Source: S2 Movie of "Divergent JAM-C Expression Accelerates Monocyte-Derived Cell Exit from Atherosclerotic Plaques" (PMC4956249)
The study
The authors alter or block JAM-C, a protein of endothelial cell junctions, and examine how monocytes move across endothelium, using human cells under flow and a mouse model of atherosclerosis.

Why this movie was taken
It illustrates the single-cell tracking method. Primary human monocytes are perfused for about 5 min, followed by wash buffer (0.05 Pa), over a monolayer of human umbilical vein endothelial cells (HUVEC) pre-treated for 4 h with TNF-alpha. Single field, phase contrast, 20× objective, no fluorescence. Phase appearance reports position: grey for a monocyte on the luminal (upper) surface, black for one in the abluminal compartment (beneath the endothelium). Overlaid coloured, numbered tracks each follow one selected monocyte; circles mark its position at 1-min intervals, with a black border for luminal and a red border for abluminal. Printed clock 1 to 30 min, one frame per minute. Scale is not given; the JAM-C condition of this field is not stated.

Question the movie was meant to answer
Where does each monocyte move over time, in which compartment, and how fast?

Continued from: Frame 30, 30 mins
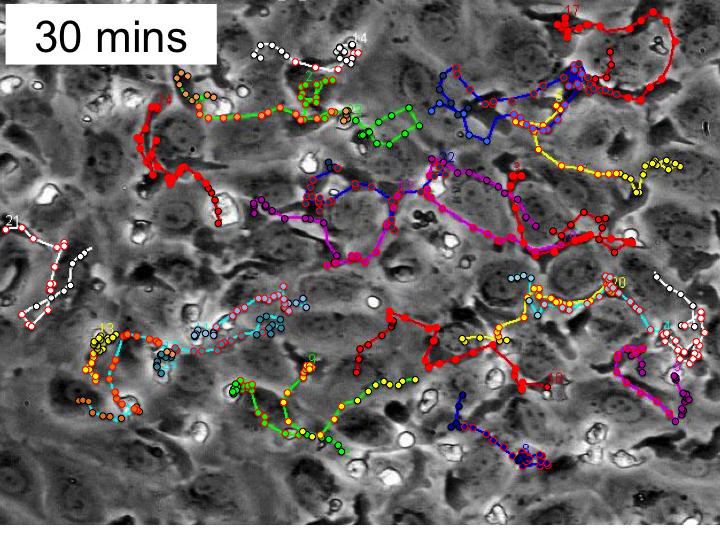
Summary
TNF-alpha-inflamed HUVEC act as a two-way barrier: they capture monocytes, let them through, and later let some return. At 1 min the sheet is confluent and nearly empty; by 2-3 min many monocytes have arrested, presumably through selectins and integrins. By 5 min many have spread, polarized and begun crawling in scattered directions, which favours active movement over drag. Tracked crossing begins at 6-7 min (cells 22, 5 and 8), peaks near 13 min, when at least five tracked cells switch together, and by 15 min 21 of 25 are scored beneath the endothelium. Late searchers 2, 19 and 6 cross at 16-17 min, and cell 12 at 19 min, so all 25 cross.

Beneath the sheet, monocytes run, pause and turn, often around HUVEC nuclei. Cell 9 emerges briefly at 16-17 min and re-enters. Lasting returns begin with cells 14 (17 min), 13 (18-19 min) and 5 (19 min), then 11, 16 and 25 (23 min), 8 and 23 (26 min), and 10 with probably 18 (30 min). These ten cells spent about 8-19 min beneath. The endothelium shows no obvious large gaps throughout, so traffic probably uses small, resealing openings.

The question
The movie answers this mostly. Where each monocyte goes is clear: the 30-min frame holds the full tracks. Compartment is fairly clear, from luminal at 2-5 min, through mostly abluminal at 15 min, to about 15 abluminal and 10 luminal cells at 30 min. However, a few borders are hard to read, and early darkening often meant spreading rather than crossing, so the scoring cannot always be checked independently. Speed is only relative: many cells move up to about a body diameter per minute and occasionally two, as cell 10 does between 25 and 26 min, while others, such as cell 8 after 15 min, nearly stop. Without a scale, absolute speed is unavailable. Nor can one field of unstated condition show what JAM-C does; in other work, blocking endothelial JAM-C increased reverse passage of neutrophils in mouse venules and of monocytes through HUVEC (cited in PMC4504024).

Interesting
1. Monocytes share abluminal routes. Cells 12, 19 and 22 trace nuclear margins, and cell 20 follows cell 4. Nuclei may obstruct this thin space, or earlier cells may leave a trail. Endothelial focal adhesions are another candidate: neutrophils beneath HUVEC steer around them, and few were seen crawling under nuclei (PMC8167051). The overlap is clear, its cause uncertain. Tests: label nuclei, focal adhesions and matrix, and compare path overlap with randomized tracks.

2. Emerged monocytes stay attached. None of the returned tracked cells is lost by 30 min; cells 8, 13, 14 and 16 stay within about one or two body diameters of their exits, and cell 5 creeps about three diameters in 11 min. They may be held by integrins or still partly inserted in the junction, although cell 5's crawling argues against insertion there. Retention is clear, mechanism unknown. Tests: confocal imaging with labelled VE-cadherin, and integrin blockade after emergence.

3. Searching is slow but passage is fast. Cells 2, 6 and 19 stay luminal for ten minutes or more, then switch within about a minute, so permissive exits may be scarce or individual cells slow to become competent. Neutrophils prefer certain junctional sites on HUVEC (PMC8437435), which would fit scarce exits. The timing is fairly sure, the cause a guess. Tests: image junctions live, and ask whether successive monocytes reuse the same sites.

